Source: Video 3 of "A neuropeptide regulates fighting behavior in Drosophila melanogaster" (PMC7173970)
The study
The authors use mutants, neuron silencing and activation, circuit tracing and recordings to test whether the neuropeptide Drosulfakinin (Dsk) and the brain neurons that make it have a role in fighting, and how these neurons relate to P1 neurons, known from earlier work to promote aggression and courtship.

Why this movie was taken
It is part of the tests of functional connection between P1 and Dsk neurons. Brains were dissected from young adult flies. P1 neurons (R71G01-LexA) carry P2X2, an ATP-gated channel, so ATP (2.5 mM in the experiments) activates them. Dsk neurons (DskGAL4) carry the calcium sensor GCaMP6m, brighter when calcium rises. Left: false-colour image, blue low to red high, bar 0-200 (unit not printed, probably ΔF/F in %). Right: ΔF/F (%) against time, axis 0-30 s, drawn as the movie runs; the trace ends near 27 s. ATP onset is not marked in the frames shown. Which Dsk cell is filmed and the spatial scale are not given.

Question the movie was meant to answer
Does calcium in Dsk neurons change when ATP is applied to activate P1 neurons, and if so, how and when?

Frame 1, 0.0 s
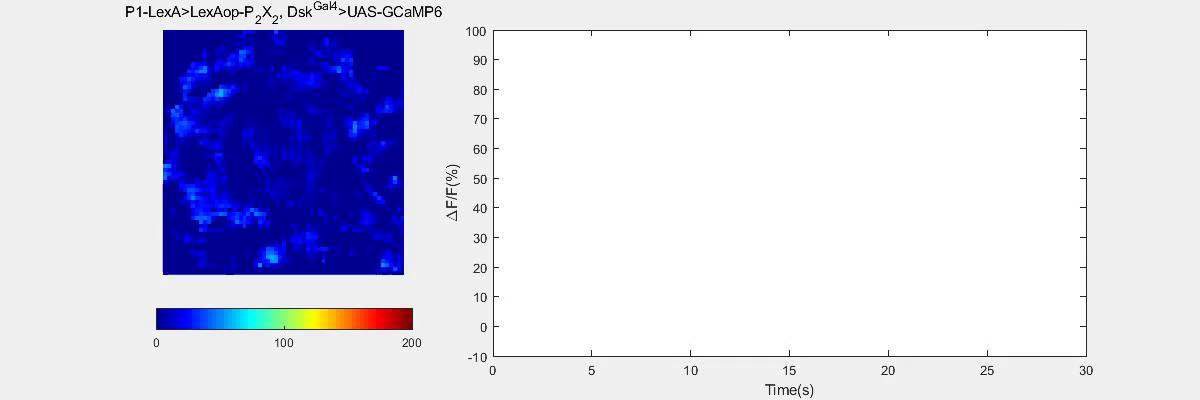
The Dsk neuron is sitting at or near resting calcium, before any visible response to P1 activation. Dsk neurons are a small group of peptide-producing brain cells that make Drosulfakinin, a relative of vertebrate cholecystokinin. In neurons generally, depolarization opens voltage-gated calcium channels, and the calcium that enters helps drive release of peptide-filled vesicles, so GCaMP6m here reports activity that could lead to Dsk release, not release itself.

The experiment asks whether P1 neurons can drive these cells. Fly neurons have little native response to ATP, so ATP should depolarize mainly the P1 cells carrying P2X2. A calcium rise in the Dsk neuron would then mean that excitation travelled from P1, directly or through intermediate cells. The dissected brain keeps its local circuits but lacks sensory input from another fly.

At this moment GCaMP6m signal is near the bottom of the scale across a broad, rounded central area, probably a cell body, and the trace has not begun. The weak patches, at most about a third of the scale, lie mostly around that area. They are more likely noise where baseline fluorescence is dim than local calcium entry, though one frame cannot settle this.

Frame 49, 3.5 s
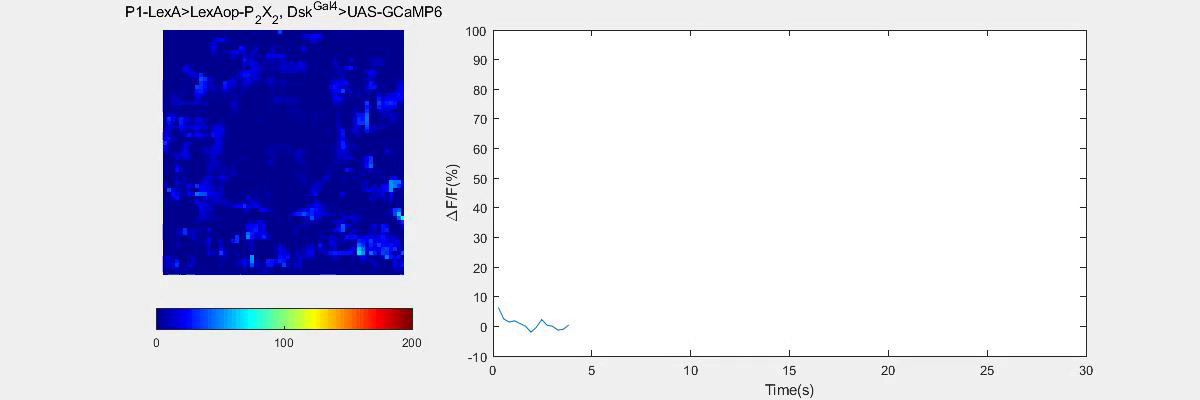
The Dsk neuron stays at resting calcium through the first 3.8 s of the trace, with no sign yet that excitation from P1 has reached it. ΔF/F slips from about 6% to zero within two seconds, then wavers within roughly 2% of it. A real burst of calcium entry should lift the signal across the cell and outlast single frames, because GCaMP6m takes a good fraction of a second or more to dim. Instead, the central area stays uniformly low, while the weak patches around it appear and vanish at different places, which strengthens the earlier reading that they are noise.

The small initial decline could be slight bleaching, settling of the preparation or a little leftover calcium; the trace cannot separate these. Because ATP onset is unmarked, this quiet stretch could be before ATP, or ATP may still be diffusing to the P1 cells. Either way, it shows no strong ongoing activity in this Dsk neuron, and gives a baseline for judging any later rise.

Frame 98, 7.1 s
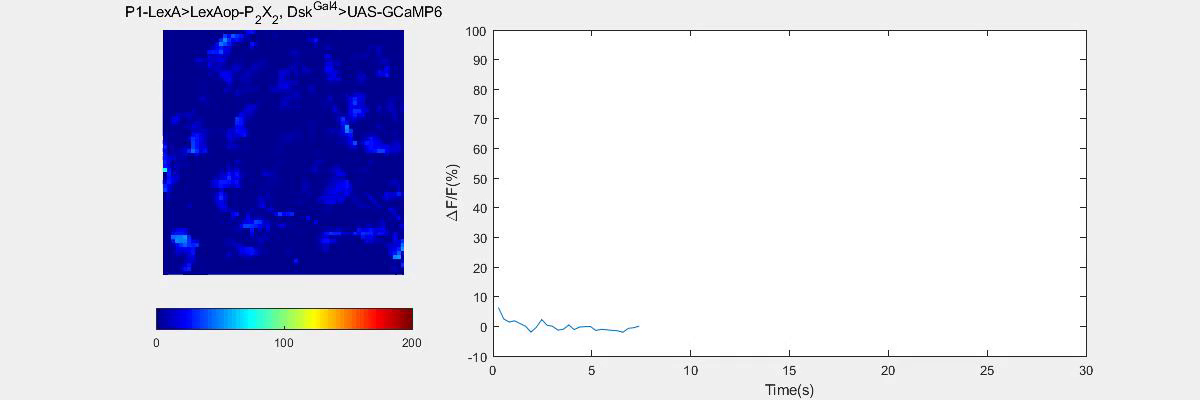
The Dsk neuron is still at rest at 7.1 s, with no sign that P1 excitation has reached it. ΔF/F stays between about 0 and -2%, and its small return to zero at the end is no larger than earlier wavering, so it is not yet the start of a response. The probable cell body remains low throughout, while the weak patches, mostly around it, keep changing place, as expected of noise.

The longer baseline makes steady bleaching a poorer explanation for the first drop, since the signal levelled off instead of continuing to fall at that rate. The neuron also shows no spontaneous calcium bursts over these seconds, so a later large, sustained rise would be harder to dismiss as ongoing activity. The flat trace does not exclude weak input below the threshold for calcium entry, or inhibition, which GCaMP6m reports poorly when calcium is already low.

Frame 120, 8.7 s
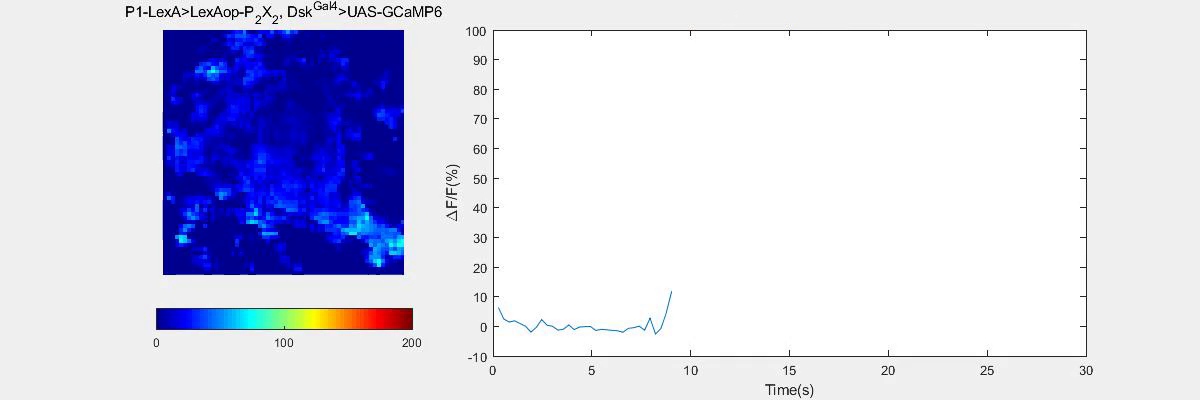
The Dsk neuron's calcium is now starting to rise, just after ATP was applied to activate P1. The ATP label shows from about 8.0 to 8.5 s on the trace clock, so the earlier quiet stretch was a true pre-stimulus baseline. ΔF/F wobbles between about 3 and -2.5% while the label is on, then climbs to about 12% by 9.0 s, beyond any earlier fluctuation. GCaMP6m signal also spreads through the previously dark probable cell body, more on one side, unlike the scattered noise.

Probably, ATP opened P2X2 in P1 neurons, and their output depolarized the Dsk cell enough to admit calcium through voltage-gated channels. The delay, under a second, includes ATP diffusion and sensor rise time, so it cannot tell direct from indirect connections. The brightest patch, at the cell's edge, could be a neurite or tissue shifted by ATP delivery; a sustained rise across the cell would argue against movement alone.

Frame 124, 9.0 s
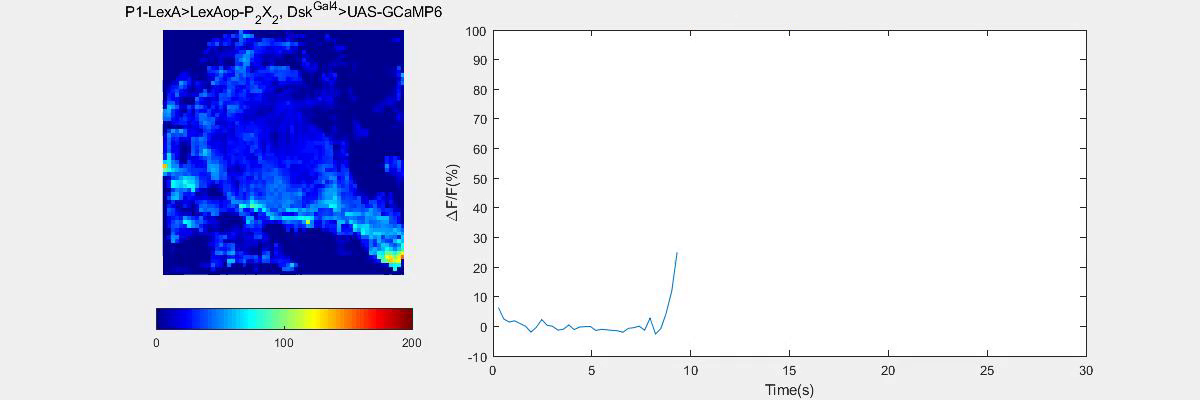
Calcium in the Dsk neuron is climbing steeply, with ΔF/F doubling from about 12% to 25% in roughly 0.3 s. Each step is larger than the one before, so calcium entry, as GCaMP6m follows it, is still far outpacing removal. The signal now fills much of the rounded cell body, and the patch at its edge has become a tapering band continuous with it, which favours a neurite.

The neurite and the adjoining margin of the cell body lead, reaching about half the scale or slightly more, while the interior lags. Synaptic input in fly neurons generally arrives on neurites, and thin processes and the layer beneath the membrane gain calcium faster than the deep cytoplasm, so this order fits excitation arriving from the P1 circuit. However, the thin, one-sided rim could partly reflect a small tissue shift or dim baseline at the edge. The rise inside the cell body makes movement alone less likely.

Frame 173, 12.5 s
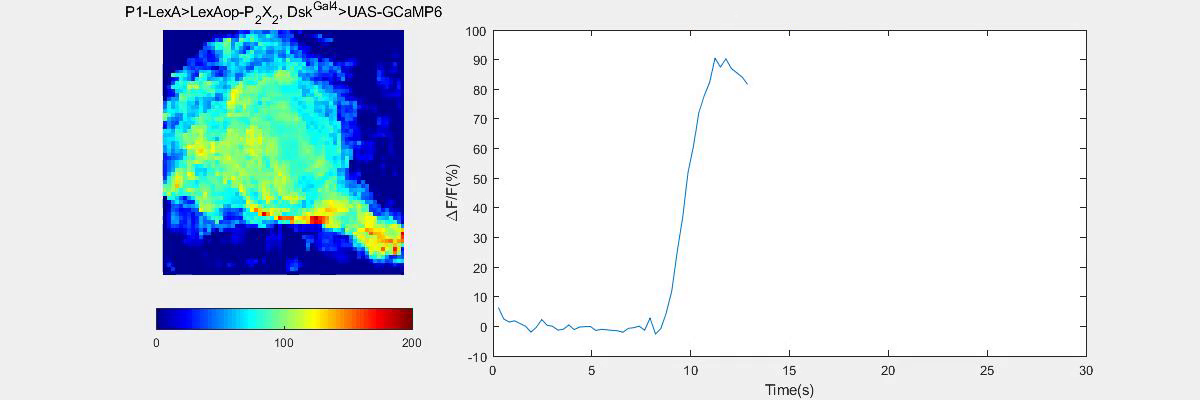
The Dsk neuron reaches the peak of its calcium response and begins to recover. ΔF/F climbs fastest until about 10 s, slows, tops out near 90% between 11.2 and 11.8 s, then eases to about 82%. At the top, calcium entry is roughly balanced by pumping and buffering; the decline means removal now exceeds entry, probably because P1 drive is fading or Dsk calcium channels are inactivating. Sensor saturation is an unlikely cause, since the same sensor reads higher in the neurite.

The neurite leads throughout: it passes half its peak about 0.3 s before the cell body, and its brightest part reaches the top of the scale by about 10.1 s, a second before the cell as a whole peaks. The rounded interior, perhaps the nucleus, trails slightly on the way up but has nearly caught up by 11.2 s, at about 85-95%, and then holds that level. The neurite dims first, as expected of a thin process with much membrane for its volume. This sustained, cell-wide rise rules out movement as the main cause, though the thin, hot lower rim may still be an edge effect. It supports P1 exciting Dsk neurons, but excluding a direct ATP effect needs flies without P2X2.

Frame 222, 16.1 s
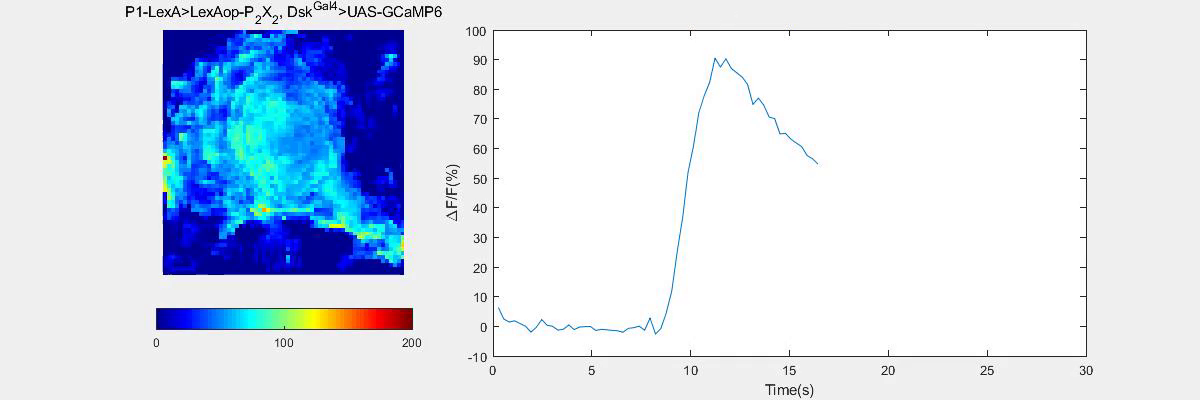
The Dsk neuron is clearing its calcium, but far more slowly than it gained it. ΔF/F falls from about 82% to 55% in roughly 3.5 s, some 8% per second against a rise of well over 30% per second. GCaMP6m alone should dim faster than this, so calcium itself is probably staying high: weaker entry may continue while pumps work, from lingering ATP on P1, persistent P1 firing, or slow peptide or circuit input. The movie cannot tell these apart. Prolonged calcium would suit peptide vesicles, which in other neurons generally need sustained activity for release.

The neurite loses most, from above 120 to roughly half scale, and the outer cytoplasm also drops, while the rounded interior, late to fill, now equals or exceeds much of it. That order fits thin or membrane-near regions exporting calcium first and the deep cytoplasm or nucleus lagging. The hot lower rim flickers and shifts position, supporting an edge effect.

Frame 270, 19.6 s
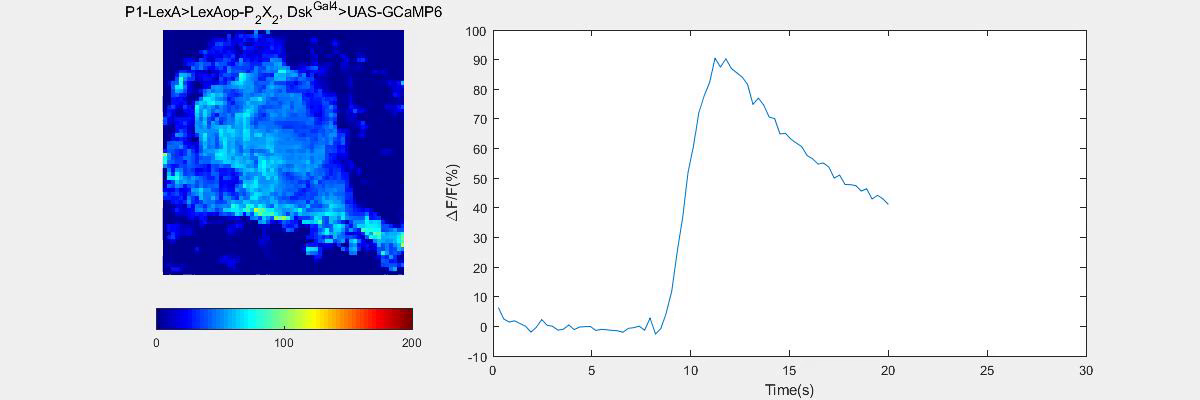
The Dsk neuron keeps clearing calcium at an ever gentler pace, with no second burst. ΔF/F falls from about 55% to 41%, roughly 4% per second, half the previous rate, and passes half its peak near 19 s, about 7 s after topping out. Pumps and exchangers work more slowly as calcium falls, so some slowing is expected. The fractional loss also eases slightly, however, which hints at weak continuing entry or release from internal stores; ATP washout could set this pace too.

The cell body is becoming more even, at about a fifth to a quarter of the scale, so the gradients left by calcium entry are largely gone. The rounded interior still reads slightly above the outer cytoplasm, which suggests that calcium clears last from the deep part of the cell. The neurite has recovered furthest: averaged across its width it is now at 40-50, from about 120 at its peak, and it passed half its peak about two seconds before the cell body. Its brightest points still alternate between about 80 and 115 within a second while the trace falls smoothly, which suggests small tissue or focus shifts rather than renewed firing.

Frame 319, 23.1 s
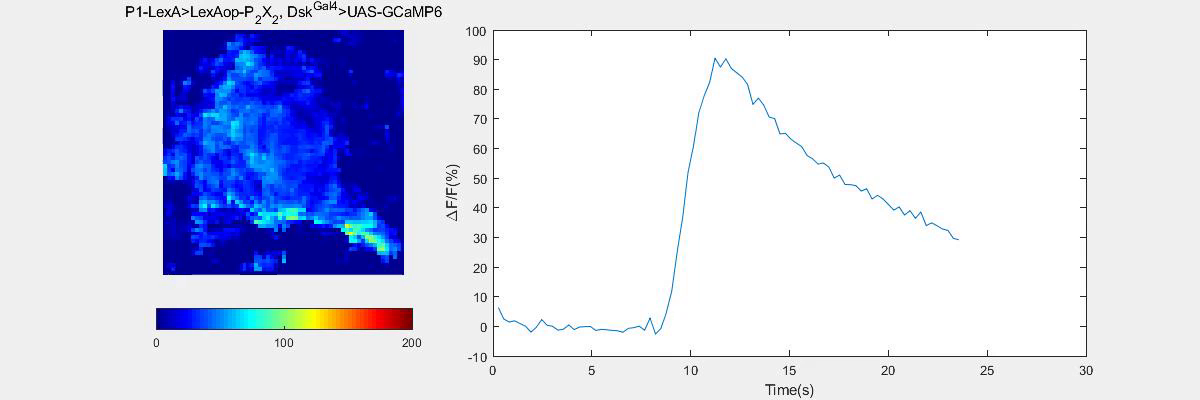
The Dsk neuron continues a smooth recovery toward rest, with no renewed calcium burst. ΔF/F falls from about 41% to 29%, roughly 3.4% per second, so about a third of the peak remains some 12 s after topping out. The fractional loss, near 10% per second, is no longer easing, and the whole decline roughly fits a single exponential with a time constant of about 11 s. This weakens my earlier hint of continuing entry based on slowing. One slow process may set the pace, such as calcium extrusion, fading P1 drive or ATP washout; the movie cannot say which.

The rounded interior dims with the rest but remains at or slightly above most of the surrounding cytoplasm, at about a third of its own peak against somewhat less in the outer cytoplasm, so the deep part of the cell still lags a little. The neurite, averaged across its width, has fallen to about 30, level with the cell body although it peaked higher, so it has lost the larger share of its signal. Its brightest points flicker at roughly 60 to 110 from frame to frame, as expected where a thin process with a dim baseline shifts slightly.

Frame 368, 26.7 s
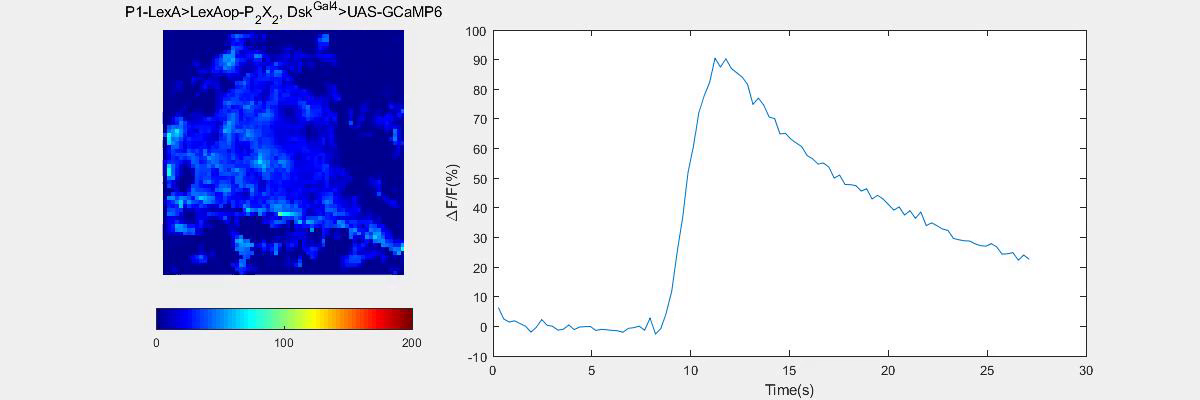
The Dsk neuron is still recovering as the recording nears its end, and has not returned to rest. ΔF/F eases from about 29% to 23%, under 2% per second, leaving roughly a quarter of the peak some 15 s after topping out. The fractional loss, about 6-7% per second, is now below the earlier 10%, so my single exponential toward baseline fits less well. A slow tail from weak continuing P1 drive, lingering ATP or slow extrusion is possible, but the gap is only a few percent, close to the trace's wobble.

The neurite fades unevenly to an average of about 20, no higher than the cell body, whose interior sits near 25, while its brightest points are still around 40-60. The lower rim flares to about 150 at 25.8 s without any rise in the trace, as expected of an edge effect.

Overall, calcium in this Dsk neuron rises within about a second of the ATP label and stays up for many seconds after the label goes, consistent with excitation from P1. The label does not show when ATP itself is washed away. Whether the connection is direct remains open.

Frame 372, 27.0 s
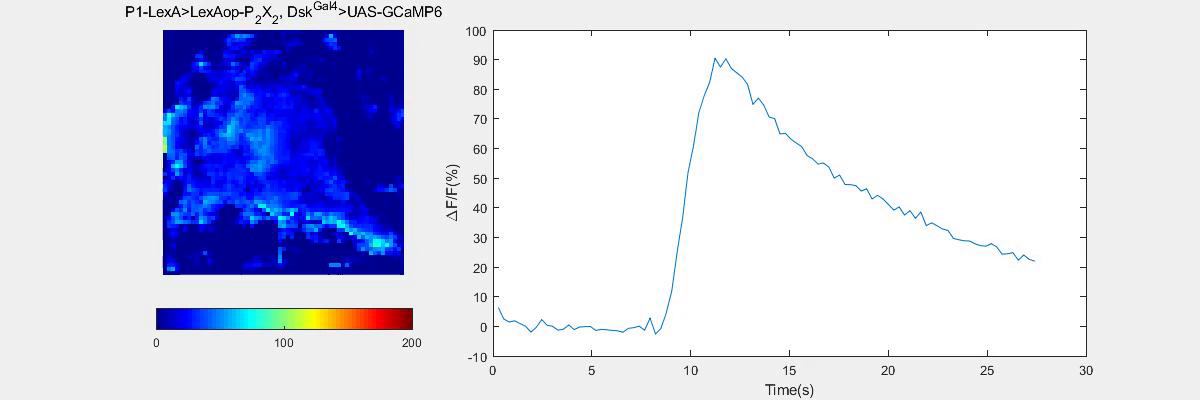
The Dsk neuron did not visibly change state in this last fraction of a second: it is still slowly clearing calcium, and the recording ends before it returns to rest. ΔF/F slips from about 23% to 22%, a step within the trace's wobble but still far above the pre-ATP baseline of a few percent around zero. The incomplete recovery means the movie cannot show whether calcium returns fully to its starting level or settles above it.

The cell's lower margin and the tapering band at its end brighten to roughly 60-80 in places while the trace does not rise, so this is probably flicker or a small focus shift, not new calcium entry. Averaged across its width the neurite still reads about the same as the cell body. Most of the cell body remains low, with a few slightly brighter patches that have changed shape since the previous frame, as noise would.

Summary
P1 neurons carrying P2X2 should depolarize when ATP binds. If their output excites Dsk neurons, calcium should enter the Dsk cell, probably through voltage-gated channels, and brighten GCaMP6m. The Dsk neuron began at rest: after a small initial drop, ΔF/F stayed within about 3% of zero until 8.5 s on the trace clock, without spontaneous bursts. An ATP label appeared from about 8.0 to 8.5 s. Calcium then rose first in the probable neurite and adjoining cell margin, reached 12% by 9.0 s, spread through the cell body, and peaked near 90% at 11.2-11.8 s. Removal then outpaced entry, with the neurite recovering first and the rounded interior last. The signal passed half its peak near 19 s and fell to 29% at 23.5 s and 22% at 27.4 s, when recording ended before full recovery. In neurons generally, such prolonged calcium favours neuropeptide release, but this movie does not measure Dsk release or fighting.

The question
Yes: calcium in this Dsk neuron rises strongly when ATP is applied to activate P1. The rise starts within about a second of the ATP label, peaks about three seconds after it, and far outlasts it, though the label does not show when ATP itself is gone. The 8.7 s frame shows the onset against a flat baseline, 12.5 s shows the cell-wide response just past its peak, and 23.1 and 27.0 s show slow, incomplete recovery. The movie answers whether and when clearly for this cell, but how only partly. It supports excitation by P1, yet it includes no P2X2-free control, no recording of P1 itself, and no test of direct versus indirect connection. In later work on female brains, ATP activation of R71G01 neurons (which there include pC1 cells) made Dsk neurons spike, strongly in the MP1 type and more weakly in MP3, and electron microscopy found direct pC1 synapses on MP1 cells (PMC9045819). This makes a direct excitatory route plausible here without proving it.

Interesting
1. Calcium lingers in the Dsk neuron, with roughly a quarter of the peak left after 15 s. Persistent P1 drive, slow transmitter input, slow extrusion or leftover ATP could each explain this. I am confident of the slow decay, not its cause. Imaging P1 and Dsk together with timed ATP washout, or brief optogenetic P1 activation, would separate them.

2. The neurite leads the cell body by about 0.3 s at half-rise, reaches higher ΔF/F (about 120% against 93% on average, with its brightest part at the top of the scale) and falls to half its peak about two seconds sooner. This could mean that input arrives on the neurite, or that thin processes simply gain and lose calcium faster. I am fairly sure of the order; dim baseline or tissue shift may exaggerate the size. Faster imaging with a calcium-insensitive red reference and a voltage sensor would help.

3. The rounded interior trails slightly on the way up, then holds its calcium a little longer, reaching half its peak near 20 s against 18-19 s in the outer cytoplasm. It could be the nucleus, in which case P1 drive might influence transcription, perhaps of Dsk itself, or simply the thickest part of the cell body. This is speculative. A nuclear marker with nuclear-targeted GCaMP, then Dsk mRNA measurements after P1 activation, would test it.

